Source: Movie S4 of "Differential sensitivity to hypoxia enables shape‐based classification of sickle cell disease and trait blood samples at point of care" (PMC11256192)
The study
The authors mix human blood (healthy, sickle cell disease or sickle cell trait) with low (0.1%) or high (0.3%) sodium metabisulphite, a chemical oxygen scavenger, seal it in a thin glass imaging chamber and examine red blood cell shape with a portable smartphone microscope (40X air objective).

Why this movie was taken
It is one of four recordings made to follow the kinetics of sickling. It shows unstained red blood cells from a trait (heterozygous) donor, sample T187 per the caption, in brightfield; there are no fluorescent markers. Single panel, rounded field of view on black. It covers 30 min, sped up 29.5 times; t = 30 min is printed at the end. No scale bar is visible. Unsure: the caption says 0.3% metabisulphite, but the label on the last frame says 0.1%, so the dose, and whether this is Movie S3 or S4, is uncertain.

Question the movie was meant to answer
Does the shape of trait red blood cells change during 30 min with the oxygen scavenger, and if so when, how and in how many cells?

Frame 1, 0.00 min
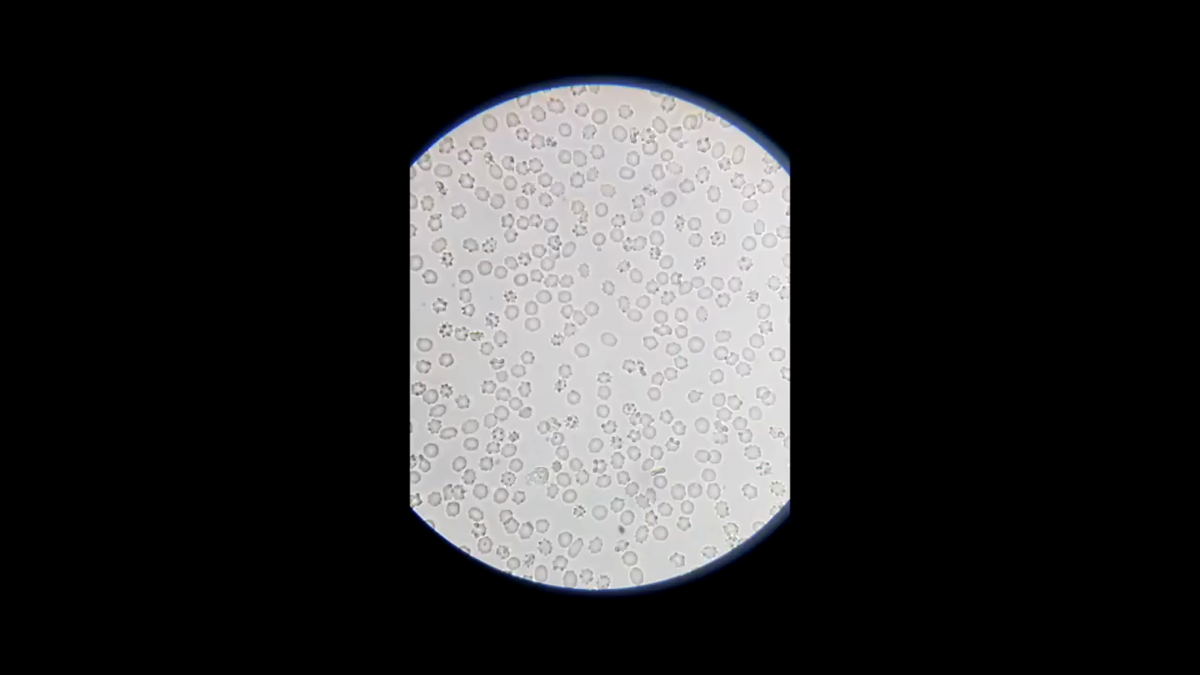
These are red cells from a sickle-trait carrier, each holding a mix of normal haemoglobin A and, typically, a smaller share of haemoglobin S. The cell has no nucleus, so its shape depends on its membrane, the spectrin skeleton beneath it and the fluid haemoglobin inside. When haemoglobin S gives up oxygen, it can polymerise into stiff fibres that push the cell into points or crescents. Haemoglobin A dilutes it and joins fibres poorly, so trait cells normally resist sickling in the body. Metabisulphite in a sealed chamber removes that protection by pulling oxygen far lower than tissues usually do, with no resupply.

At the start, most cells are still smooth round or slightly oval discs, or discs with a scalloped rim, and I see no convincing crescents. A large minority are already crenated, with short, fairly evenly spaced bumps, and some are compact and studded all over. These are echinocytes, a shape set by the membrane: the outer leaflet expands relative to the inner one. Contact with glass, raised pH, storage or the reagent solution could be responsible; the frame cannot say which. Regular spicules are therefore not evidence of polymer. A larger, granular cell among them is probably a leukocyte.

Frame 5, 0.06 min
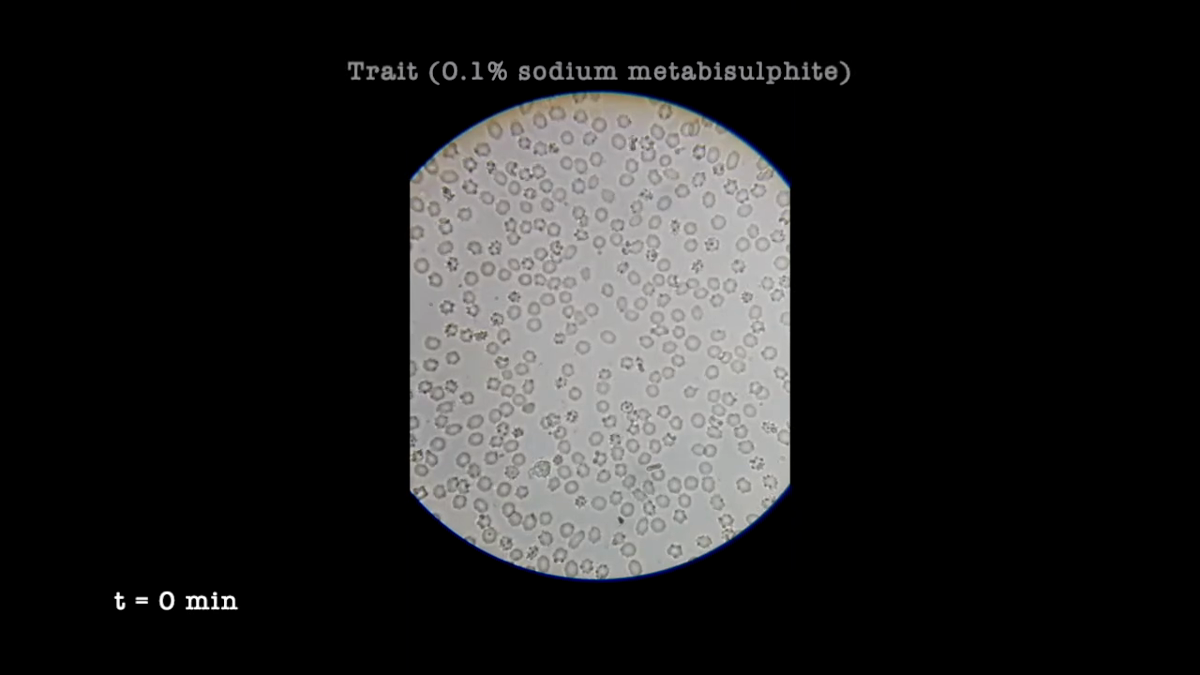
The red cells hold their starting shapes here, and the movie's own clock still reads 0 min. Smooth discs remain smooth, while individual scalloped or studded cells can be matched to themselves with much the same bumps. I see no new crescent or long, stiff point. The darker rims and clearer pale centres come with a change of focus and do not show haemoglobin rearranging.

This is therefore a baseline: the spicules were present before any visible sickling, so later counts should not treat them as polymer. Oxygen has probably not fallen far enough, or for long enough, for haemoglobin S to nucleate fibres, which dilution by haemoglobin A delays further. One slim, rod-like cell is probably a disc seen on edge, as it was already there at the start.

The probable leukocyte now shows a rounder granular body with a thin fringe on one side, perhaps early spreading or crawling, though refocusing could contribute.

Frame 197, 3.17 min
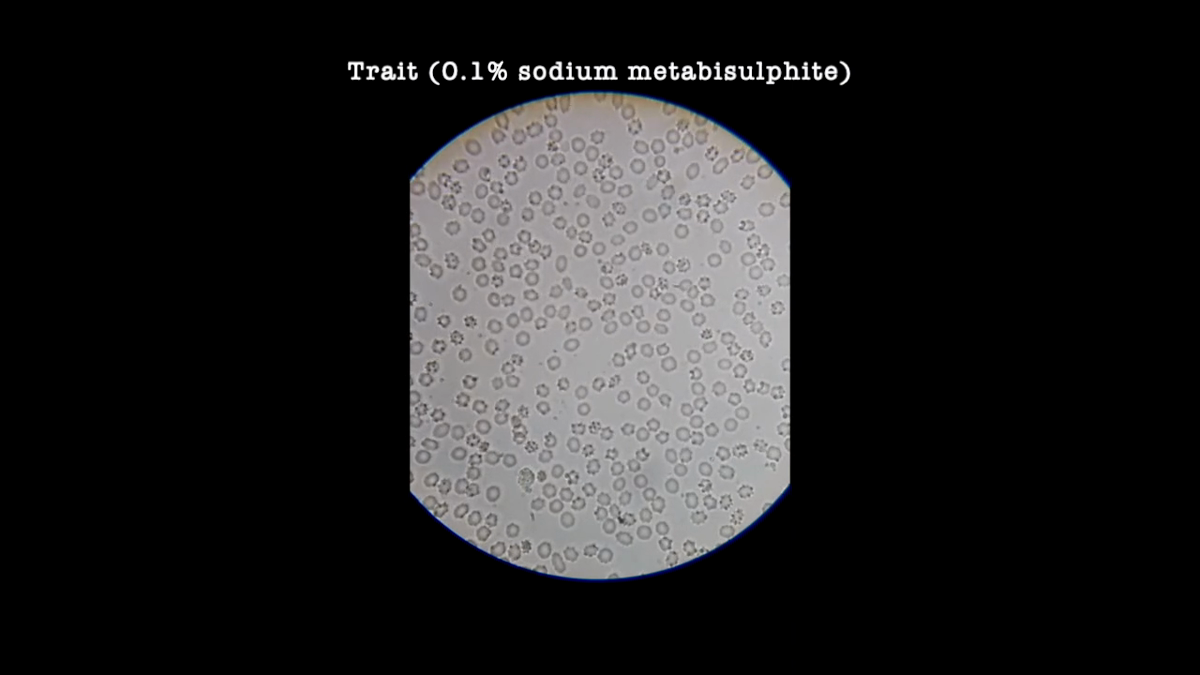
The red cells are still not visibly sickling. Round and oval discs remain common among scalloped and studded echinocytes, and I see no crescents spreading through the population. Scalloping may be deepening slowly, since the share of cells with a clearly irregular outline rises a little at steady focus, but drifting cells mix new arrivals with the original ones. A short, thin rod lies against one crenated cell at about 1 min and against a smooth disc by 3.2 min. It changes partners, so it is a separate particle, perhaps debris, rather than a membrane tether or a bundle of haemoglobin S fibres. Oxygen may still be falling, or haemoglobin A may be delaying fibre nucleation.

The probable leukocyte is clearly active, strengthening the earlier suggestion of crawling. It draws out into a body with a trailing tail by about 1.6–2.1 min, then rounds up again. It shifts by only about one and a half red-cell diameters while nearby red cells drift a bit more than two, so it is probably gripping the glass and reshaping through actin and myosin. That suggests the scavenger has not yet stopped its metabolism.

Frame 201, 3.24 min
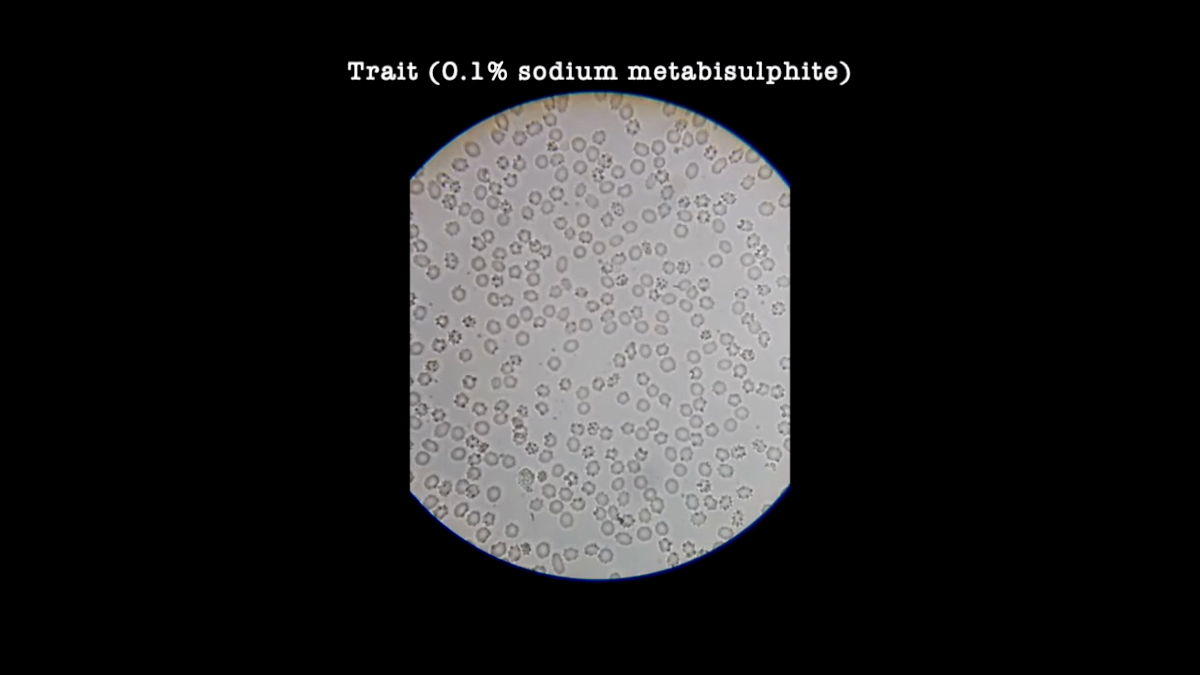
The red cells did not visibly change shape over these roughly four seconds. Discs and studded echinocytes can be matched one to one, each with much the same outline and bumps, and they move only slightly. The interval is short, but it still says something: in other work, once haemoglobin S fibres nucleate in a strongly deoxygenated cell, they can grow and deform it within seconds. No cell here is caught making that switch, which fits a population still in the delay before nucleation, though small amounts of polymer inside a round cell would not show in brightfield.

The thin rod still lies against the edge of a smooth disc, at the same length and direction. The disc beside it keeps a smooth outline with no taper toward the rod, which fits a separate particle resting on the cell rather than fibres pushing out its membrane. The probable leukocyte stays rounded and in place, with no new tail.

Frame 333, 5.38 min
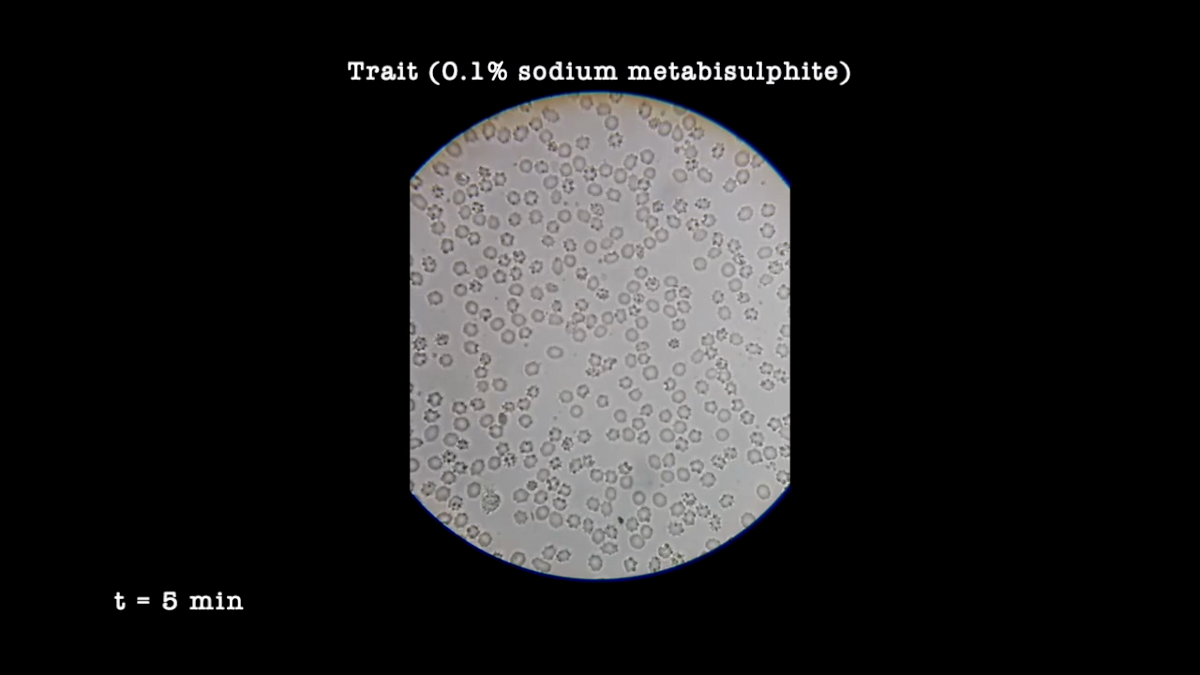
The red cells still show no visible sickling at the 5 min mark. Discs that drift only a little can be followed with smooth outlines, studded echinocytes stay studded, and no crescents or long points appear. Any haemoglobin S polymer must be absent or too sparse to distort the cells. That fits incomplete deoxygenation or a long delay before fibres nucleate, and the frames cannot separate the two. Crenation, however, is creeping up: cells with clearly irregular outlines have gone from about one in six at the start to nearly three in ten at unchanged focus. This is a membrane change that precedes sickling, though drift also exchanges cells. The thin rod slides across the face of the disc it touched and reaches the edge, confirming a separate particle. A cluster of overlapping cells rearranges and one now looks dark and narrow, probably tipped on edge.

The probable leukocyte moves about three red-cell diameters toward the nearby field edge, roughly twice as far as neighbouring red cells, and becomes irregular, with a fringe trailing on the side away from the movement. Drift runs the same way and contributes, but the extra travel and rear fringe suggest active crawling, so its metabolism probably still supports actin-driven movement.

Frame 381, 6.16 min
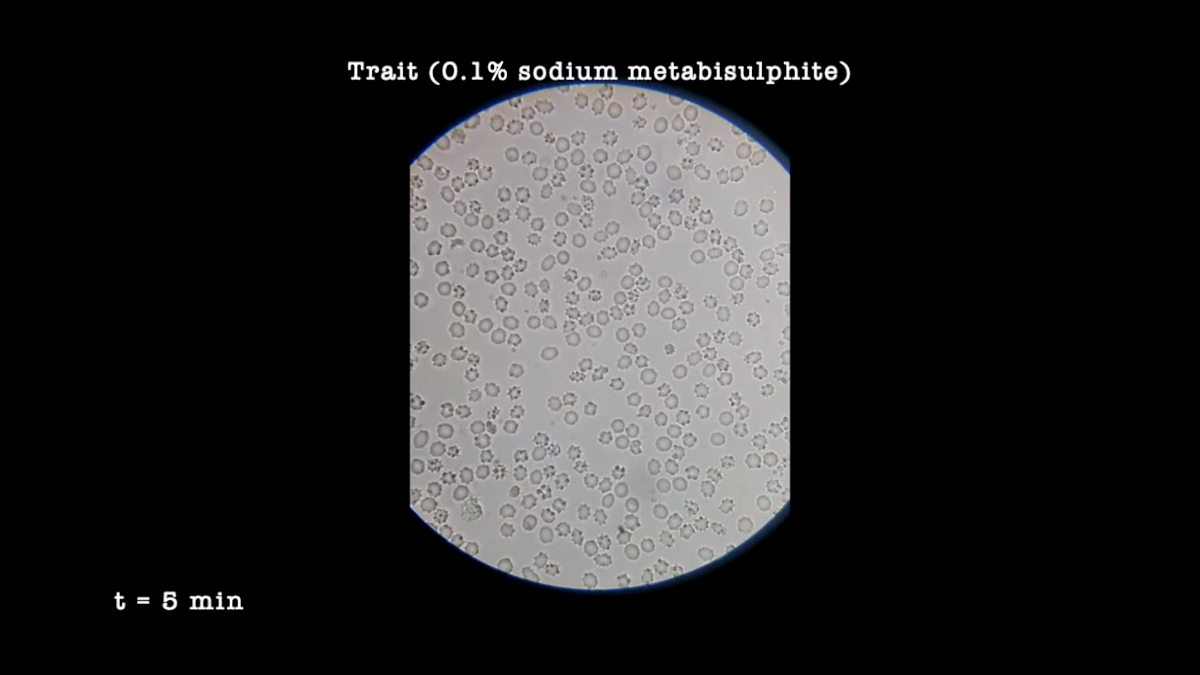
The first red cell sickles at about 6.0 min. A small disc toward the left of the field, above its middle, is still round until shortly before then. It shows a brief off-centre distortion and within about ten seconds becomes a flat, grey, many-pointed cell, which stays that way. Haemoglobin S fibres probably nucleated in this one cell and overpowered its membrane and spectrin skeleton. Its neighbours keep their shape as they drift: discs stay rounded and studded echinocytes keep their spicules. In them haemoglobin S is either unpolymerised or has too little fibre to deform the cell, and both dilution by haemoglobin A and incomplete oxygen removal remain plausible.

At the end of the interval, many discs suddenly show thinner, more angular or scalloped rims, but this coincides with a refocus that also enlarges the image, so it is not evidence of new crenation. The sharper view suggests that some cells I called smooth discs were already mildly scalloped, and the earlier frames probably undercount mild echinocytes.

The probable leukocyte keeps its granular body and trailing fringe and edges further toward the field margin, which is compatible with slow crawling.

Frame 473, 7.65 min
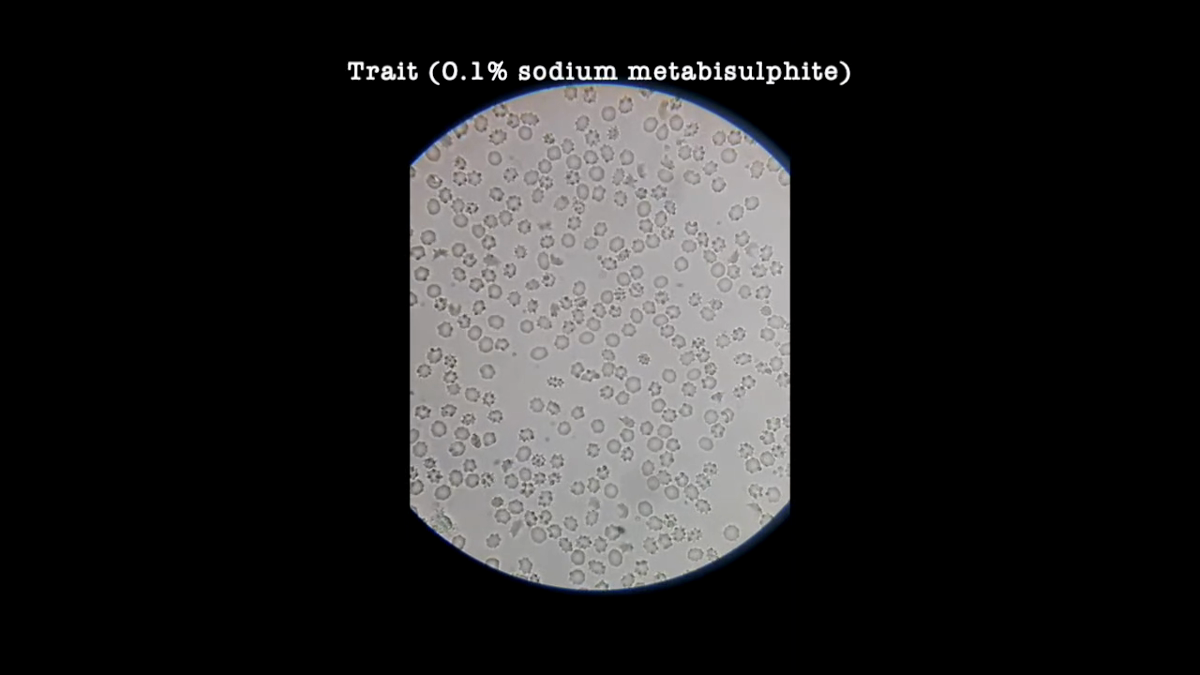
Sickling spreads to a small minority of red cells. Scattered single cells become crescents or angular, pointed shapes, with a flatter, greyer interior than the discs and evenly studded echinocytes around them. A small disc in the upper part of the field turns into a narrow crescent at about 6.3 min, and a compact studded echinocyte close by becomes angular within the next several seconds. Others follow at an increasing rate from about 7 min, leaving something under a tenth of the cells sickled. Both keep their new shapes, which argues against discs merely tipping on edge, and both discs and echinocytes can convert.

The likely cause is haemoglobin S polymer stretching the membrane and its skeleton. Neighbours in the same fluid stay unchanged, which fits separate nucleation in each cell: the delay before fibres form can depend on up to the 40th power of haemoglobin S concentration (PMC7334536), so small differences between cells would spread onset over minutes.

The probable leukocyte reaches the field margin with its fringe trailing behind, having travelled nearly twice as far as the red cells around it, so it is probably still crawling.

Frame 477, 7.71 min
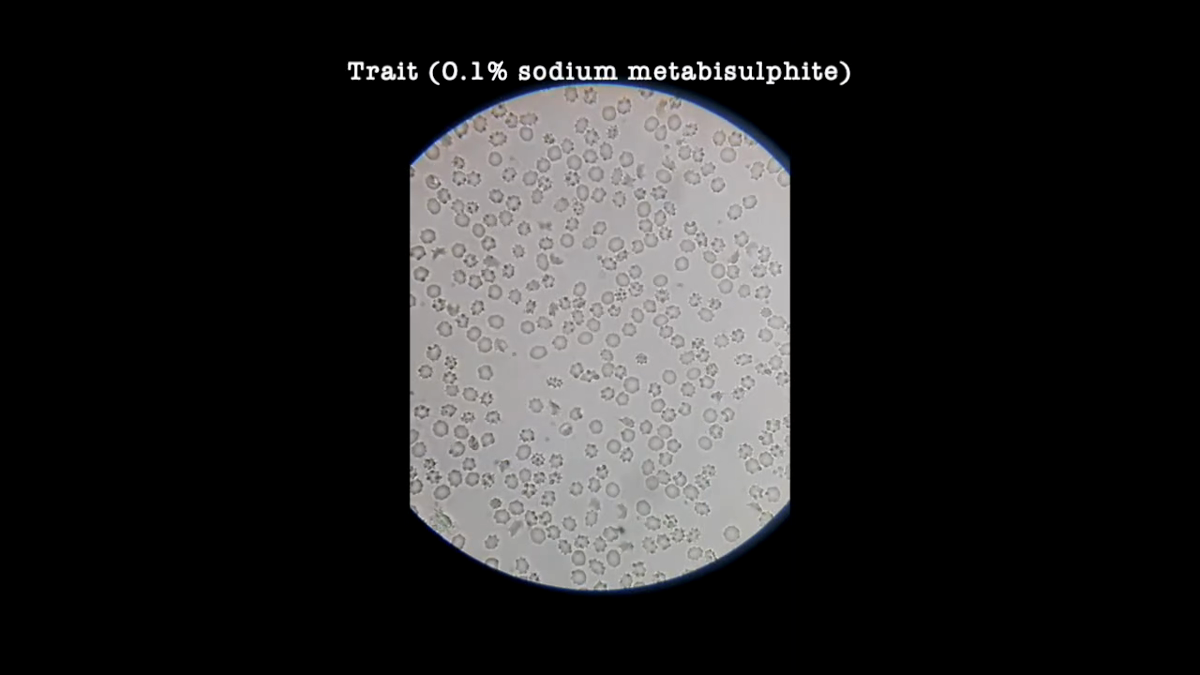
Individual red cells are now caught sickling, each within roughly four seconds. A scalloped cell touching a smooth disc becomes a flatter, grey, pointed shape while the disc keeps its outline. In a sparse area nearby, another crenated cell turns into an angular, crescent-like form. Next to it, a plain disc develops a bright, off-centre patch with a dark mass to one side, probably a deformation caught part-way as fibres gather the contents. A third cell, already scalloped with a slight dent, shows that dent more clearly, which may only be the cell turning. Most other discs and echinocytes are unchanged.

This abrupt, cell-by-cell switch supports haemoglobin S nucleating separately in each cell after a long delay, then probably growing fibres fast enough to overpower the membrane skeleton. Existing spicules do not prevent it: an echinocyte can lose its even bumps as the stiff polymer imposes a new shape. The close spacing of these converting cells could be chance or a local dip in oxygen, and the frames cannot decide. The sickled fraction remains small.

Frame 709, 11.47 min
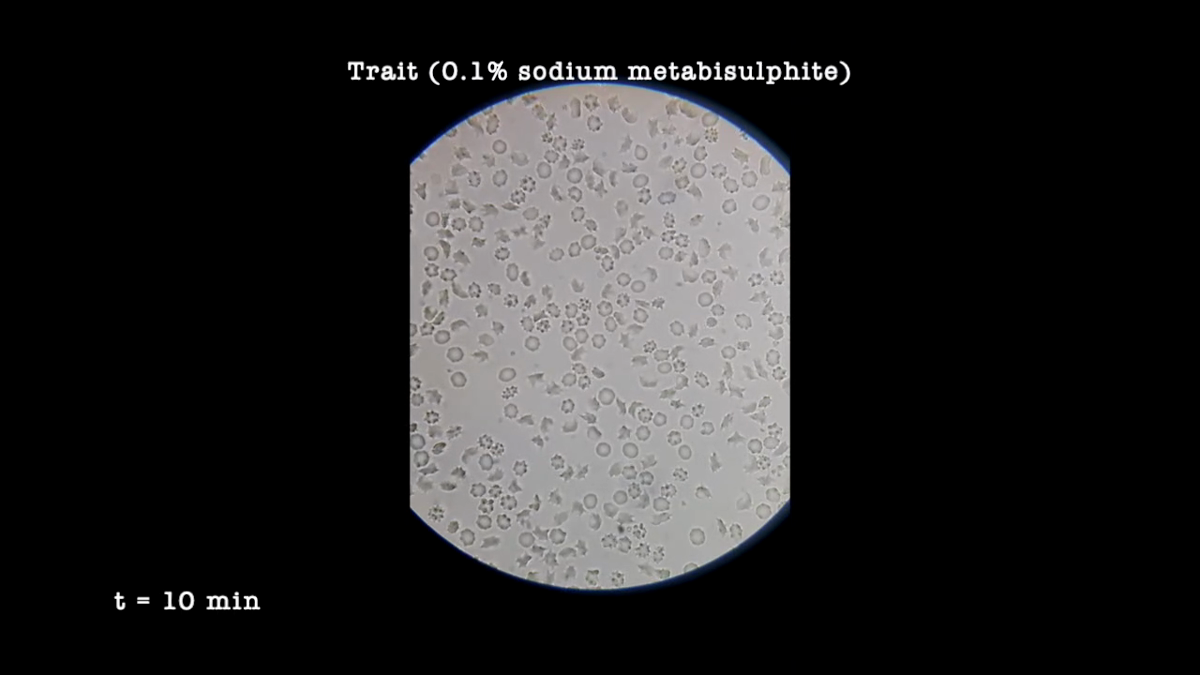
Sickling now spreads from a small minority to about half of the red cells. Conversions are fastest at about 8–10 min, with roughly 30% of cells sickled by 9 min and 40% by 9.5 min, then slow, and I see none reversing. Crescents and angular, many-pointed cells appear throughout the field rather than behind a moving front, which makes a local oxygen dip a less likely main cause. The disc with the off-centre patch becomes angular within about four seconds, so that was an early deformation rather than tilting. The dented neighbour stays a round, scalloped cell until after 10 min and is a crescent by about 10.9 min, so its dent did not mark early sickling. A smooth disc touching the pair also deforms only at about that time.

Unsickled smooth discs and evenly studded echinocytes persist right beside sickled cells. This fits a spread of nucleation delays, probably set by each cell's haemoglobin S fraction, total haemoglobin concentration and remaining oxygen. As oxygen falls, more cells would cross their threshold. The variety of points probably reflects differing numbers and directions of fibre bundles, with crescents from a few aligned ones. Trait dilution has evidently delayed sickling without preventing it here.

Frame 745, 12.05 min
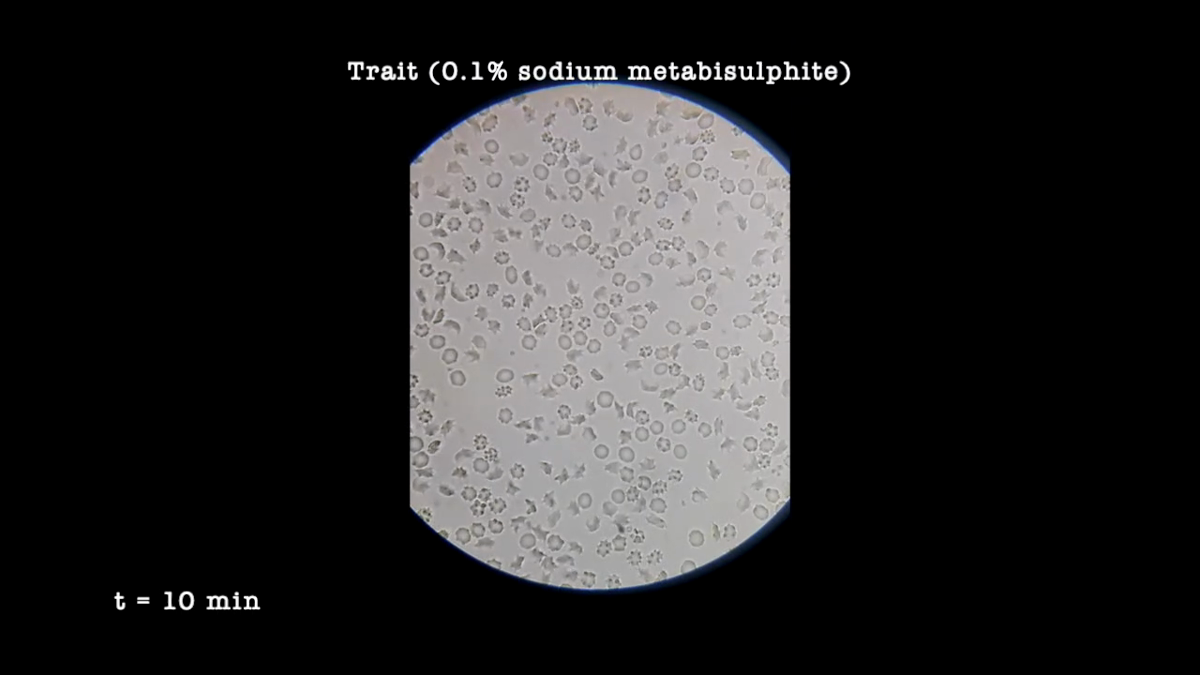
The mixed population largely holds over these 35 seconds, with at most a few new conversions and about half the cells sickled. Crescents and many-pointed cells keep their outlines as they drift and turn slightly, and none rounds up. This is what a stiff internal polymer scaffold would produce while oxygen stays low.

The clearest change is below the centre, where an evenly studded echinocyte holds its spicules until about 11.9 min. By 12.05 min the cell in its place is flatter, grey and angular, so haemoglobin S probably nucleated and deformed it within seconds. At about 11.7 min a disc in the upper right also loses its even rim and becomes a broad, pale crescent, so discs and echinocytes are both still converting. The neighbouring pointed cells and nearby smooth discs stay recognisable, again fitting a separate delay in each cell.

The remaining discs may have less haemoglobin S, lower total haemoglobin or sparse polymer invisible in brightfield. The interval is too short to tell a plateau from a pause.

